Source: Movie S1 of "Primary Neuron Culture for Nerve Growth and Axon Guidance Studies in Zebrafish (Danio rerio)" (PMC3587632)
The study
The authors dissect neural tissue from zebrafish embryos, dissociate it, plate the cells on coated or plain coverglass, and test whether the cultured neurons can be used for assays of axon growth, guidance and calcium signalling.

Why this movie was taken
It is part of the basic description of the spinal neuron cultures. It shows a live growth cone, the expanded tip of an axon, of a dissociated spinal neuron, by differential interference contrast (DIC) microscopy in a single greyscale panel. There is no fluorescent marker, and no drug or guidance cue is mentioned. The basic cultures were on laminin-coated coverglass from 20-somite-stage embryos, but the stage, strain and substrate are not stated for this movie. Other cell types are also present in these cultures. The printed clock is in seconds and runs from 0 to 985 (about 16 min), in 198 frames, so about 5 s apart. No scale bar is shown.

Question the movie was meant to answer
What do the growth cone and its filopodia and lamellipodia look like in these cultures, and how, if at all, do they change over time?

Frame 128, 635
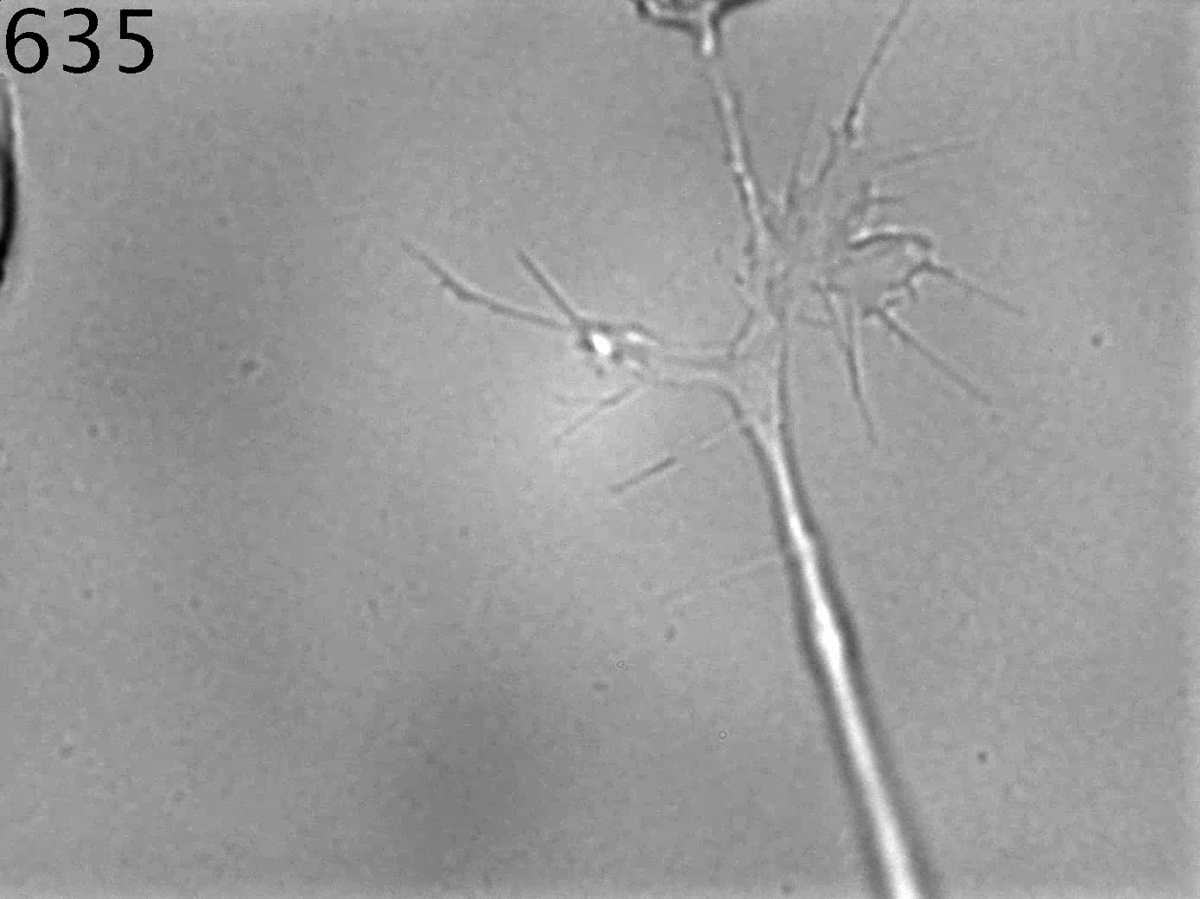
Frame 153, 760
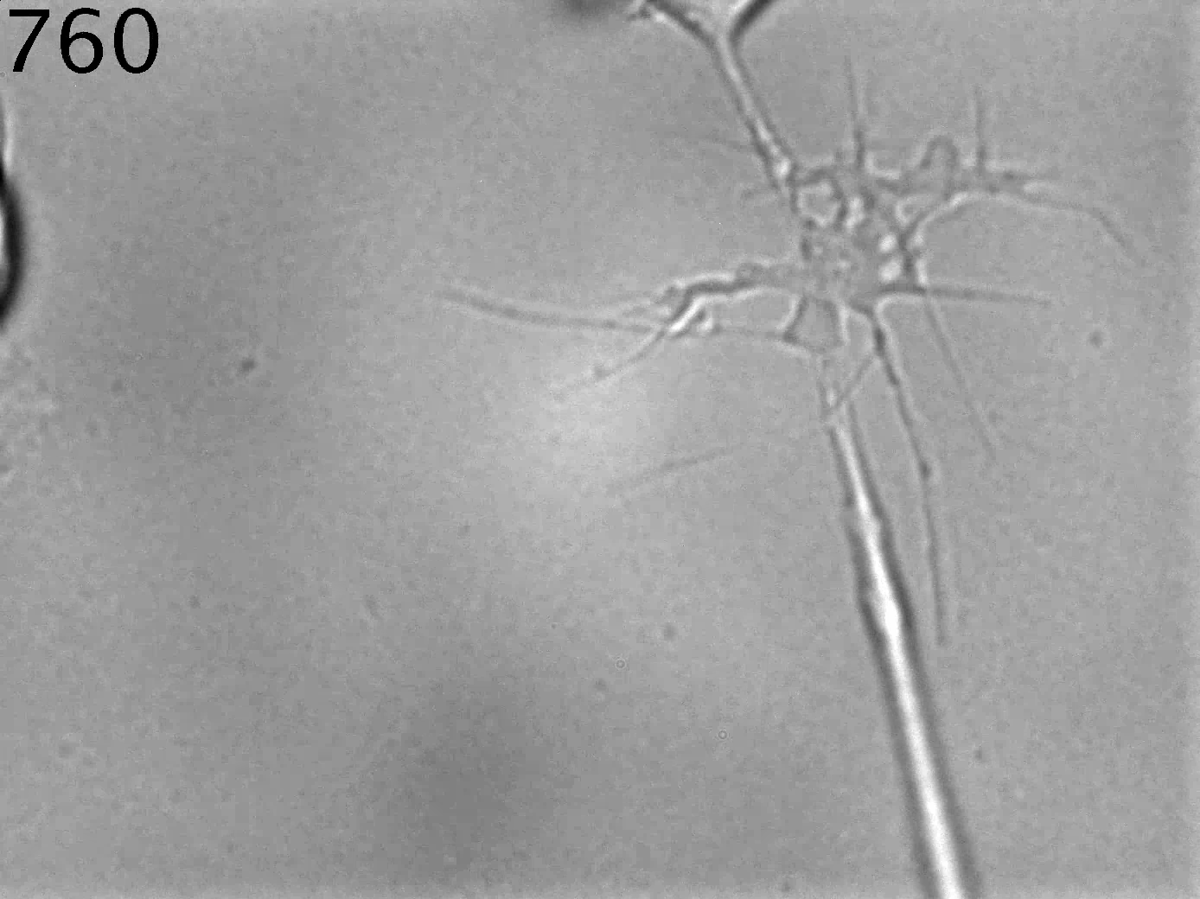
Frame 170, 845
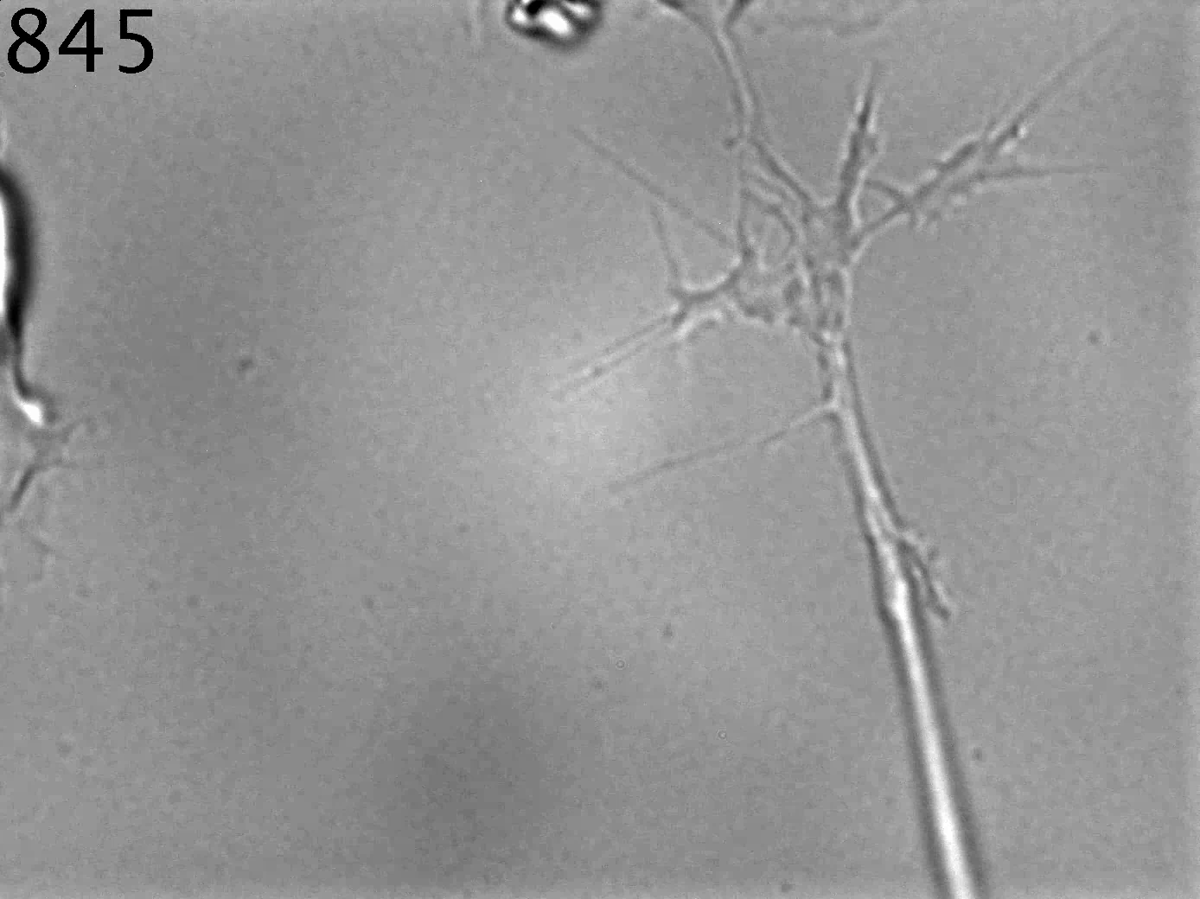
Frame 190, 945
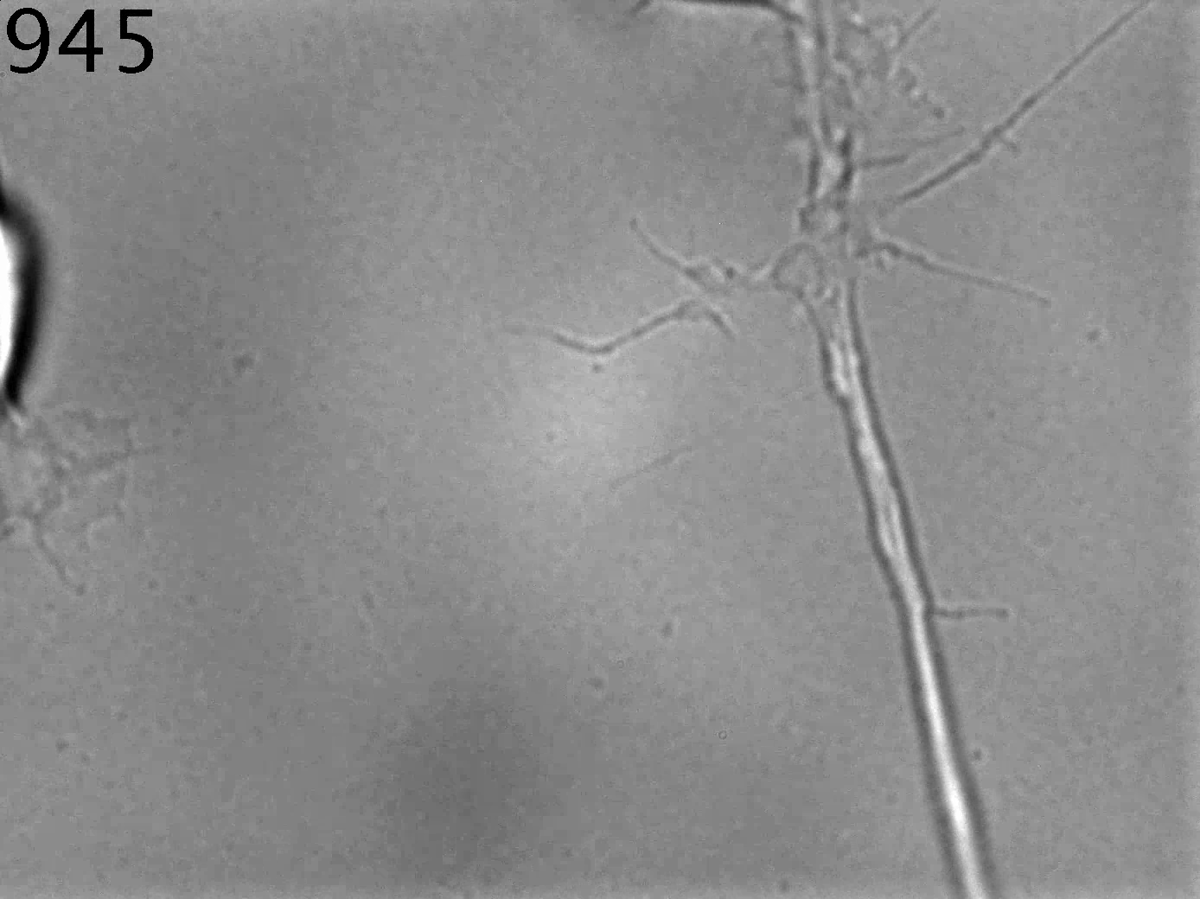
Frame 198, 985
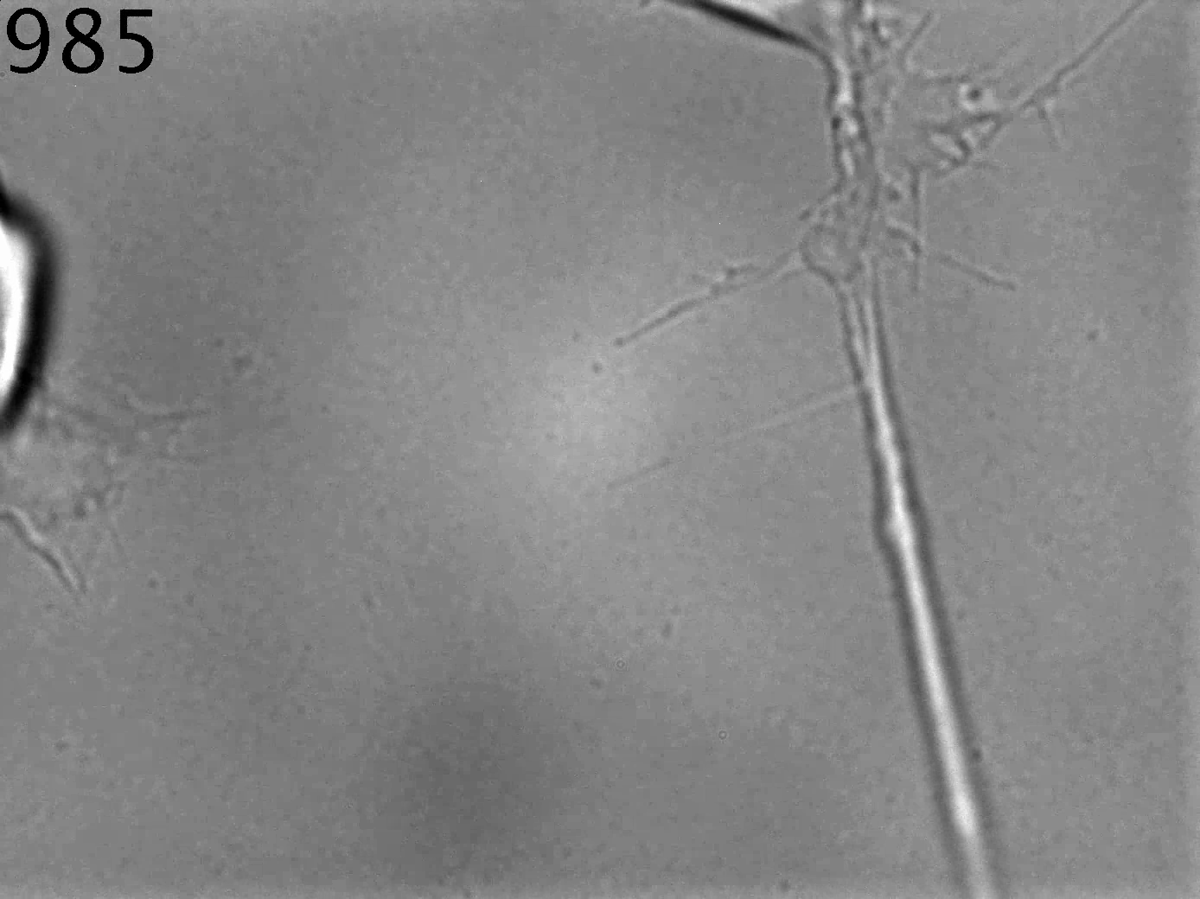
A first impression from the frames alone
The neighbour returns with a different kind of protrusion, and the ragged veil appears before the refractile knob. Seen: the early protrusion is a smooth-edged lamella. After it withdraws, a faint ragged texture shows beside the cell at 755-760, possibly a thin line already by 635-645. The bright knob is clear only at 785; it becomes a rod-like projection at 815, a drop on a stalk to the cell body at 840-845, then a thinning strand by 870-900. The veil spreads with filopodia while the rounded body comes back into the field. This order weakens the notes' idea that membrane stored in the knob starts the veil. Inference: either the cell changed protrusion mode, or the veil is a second growth cone beneath or beside it and the stalk is a tether being stretched.

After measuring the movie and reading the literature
Edge cell spreads a ragged sheet, then bulges
In one cell at the edge of the picture, a thin ragged sheet came into view about 10 to 40 seconds before a short-lived shiny bulge formed within it, but who owns the sheet and why this happens could not be tested.

What cannot be settled comes first. The root of the ragged veil lies outside the picture, nothing is labelled, and only one cell and one fully seen event exist. Ownership, cell type and mechanism are untested. Movie S2 cannot help.

What is seen is a change of shape at the left edge. A rounded cell, about 9 um across if Fig 1C is a mirrored still of this movie, draws in a lobe and leaves the field almost entirely. From 725-735 s a faint ragged edge enters just below it and is plain by 745 s. A shiny knob starts inside this area at 765 s, earlier than first reported. The first reader's order therefore holds in 1 of 1 late event. The lead is 30-40 s by eye but only 10 s under a strict three-frame rule, because the faint edge flickers near the noise. No control window passes that rule (0 of 4). Drift is below half a pixel and fixed specks keep their contrast. A possible line at 625-705 s is marginal.

The contrast between two kinds of protrusion is weaker than claimed. The early lobe already carries a saturated bulge with a beaded edge, which flattens over about 45 s. That episode starts before the recording, so its order is unknown; it does not repeat the sheet-first sequence. The late sheet does bear filopodia that the early lobe lacks, but the two may be different sectors. Bright folds and swellings also come and go on the neuron's own growth cone.

One cell with mixed protrusions is the better reading, at about 65%. The knob's rim appears to join the cell outline by 785-795 s, and the traced outline reaches it at low thresholds; at stricter ones only from 825-835 s, so this is not decisive. Late in the movie the body rests on the veil with no edge between them. A second growth cone or flat cell beneath remains possible at about 30%. The stalk's end first moves down by about 30 px, then retracts as the body overtakes it. Stretching is thus disfavoured after 855 s but not before.

The passages and figures examined do not report this behaviour; Fig 1C crops the cell out, and Figs 2-4 and both supplementary images show no such dynamics. The nearest paper opened, on cultured muscle and other precursors, already shows lamellipodia with blebs at the leading edge, and zebrafish embryonic cells combine or alternate these protrusions. What remains is one example of an order, of modest interest.

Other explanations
1. A second growth cone or flat cell under or beside the rounded body, linked to it by a stalk (about 30%). For: growth-cone-like veil, visible extent about 4 um against the 1-5 um growth cones described; root off-field. Against: contour joins the knob at low thresholds and the body merges with the veil base.
2. Stalk stretched as a tether (about 10%, compatible with 1). For: the strand end moves about 30 px down between frames 160 and 172. Against: later the end retracts left and the body overtakes it.
3. Clean change of protrusion mode (about 15%, overlaps with the best explanation). For: late filopodia, none on the early lobe. Against: bulges in both episodes, and the cell was largely out of the field for about 5 min, so different sectors may be compared.
4. The visible knob's stored membrane starts the veil (under 10%). Against: the veil is visible first, by 10-40 s. The strict test leaves only 10 s and an earlier off-field bulge is not excluded.
5. Focus, drift or display artefact (under 2%). Against: stable specks, drift at most 0.35 px, 0 of 4 control windows positive.

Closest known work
Nearest: PMC4773234 (passages opened). Cultured muscle, adipose and cardiac precursors show lamellipodia with blebs at the leading edge. Same: bulges with a flat sheet in cultured precursor cells, bleb changes over tens of seconds. Differs: not zebrafish; sheet-then-bulge order not described in the passages read. Left as new: that order in one zebrafish-culture event.
PMC2994655 (passages opened): zebrafish prechordal plate cells form blebs, lamellipodia and filopodia. Differs: gastrula, labelled, known cell type.
PMC5010735 (passages opened): zebrafish mesendoderm cells alternate actin-rich protrusions and blebs in vivo.
PMC3989058 (passages opened): review; cells combine or switch blebs and lamellipodia.
PMC2818709 (not opened, search result): live imaging of zebrafish neurons and neural crest cells.

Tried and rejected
Texture rise at 640 s as veil onset: rejected; a static ring near y=460, seen from frame 10, contributes.
Thin line near y=350 as a firm early veil: not accepted, z only 3-5 beside the halo.
Knob first at 785 s: rejected, 765 s.
Fixed lead of 30-40 s, as in my first draft: widened to 10-40 s after the strict test.
Stationary strand end, as in my first draft: withdrawn. Some a check values at frames 186-190 were border pixels (x=0), not the strand; a check excludes the border and shows the end moving.
Knob as drifting debris: disfavoured, it appears inside the field at x=22-30.
Circle fits at frames 1 and 10: poor (residuals 9-10 px), not used.
Searches for this order in zebrafish culture: no match.

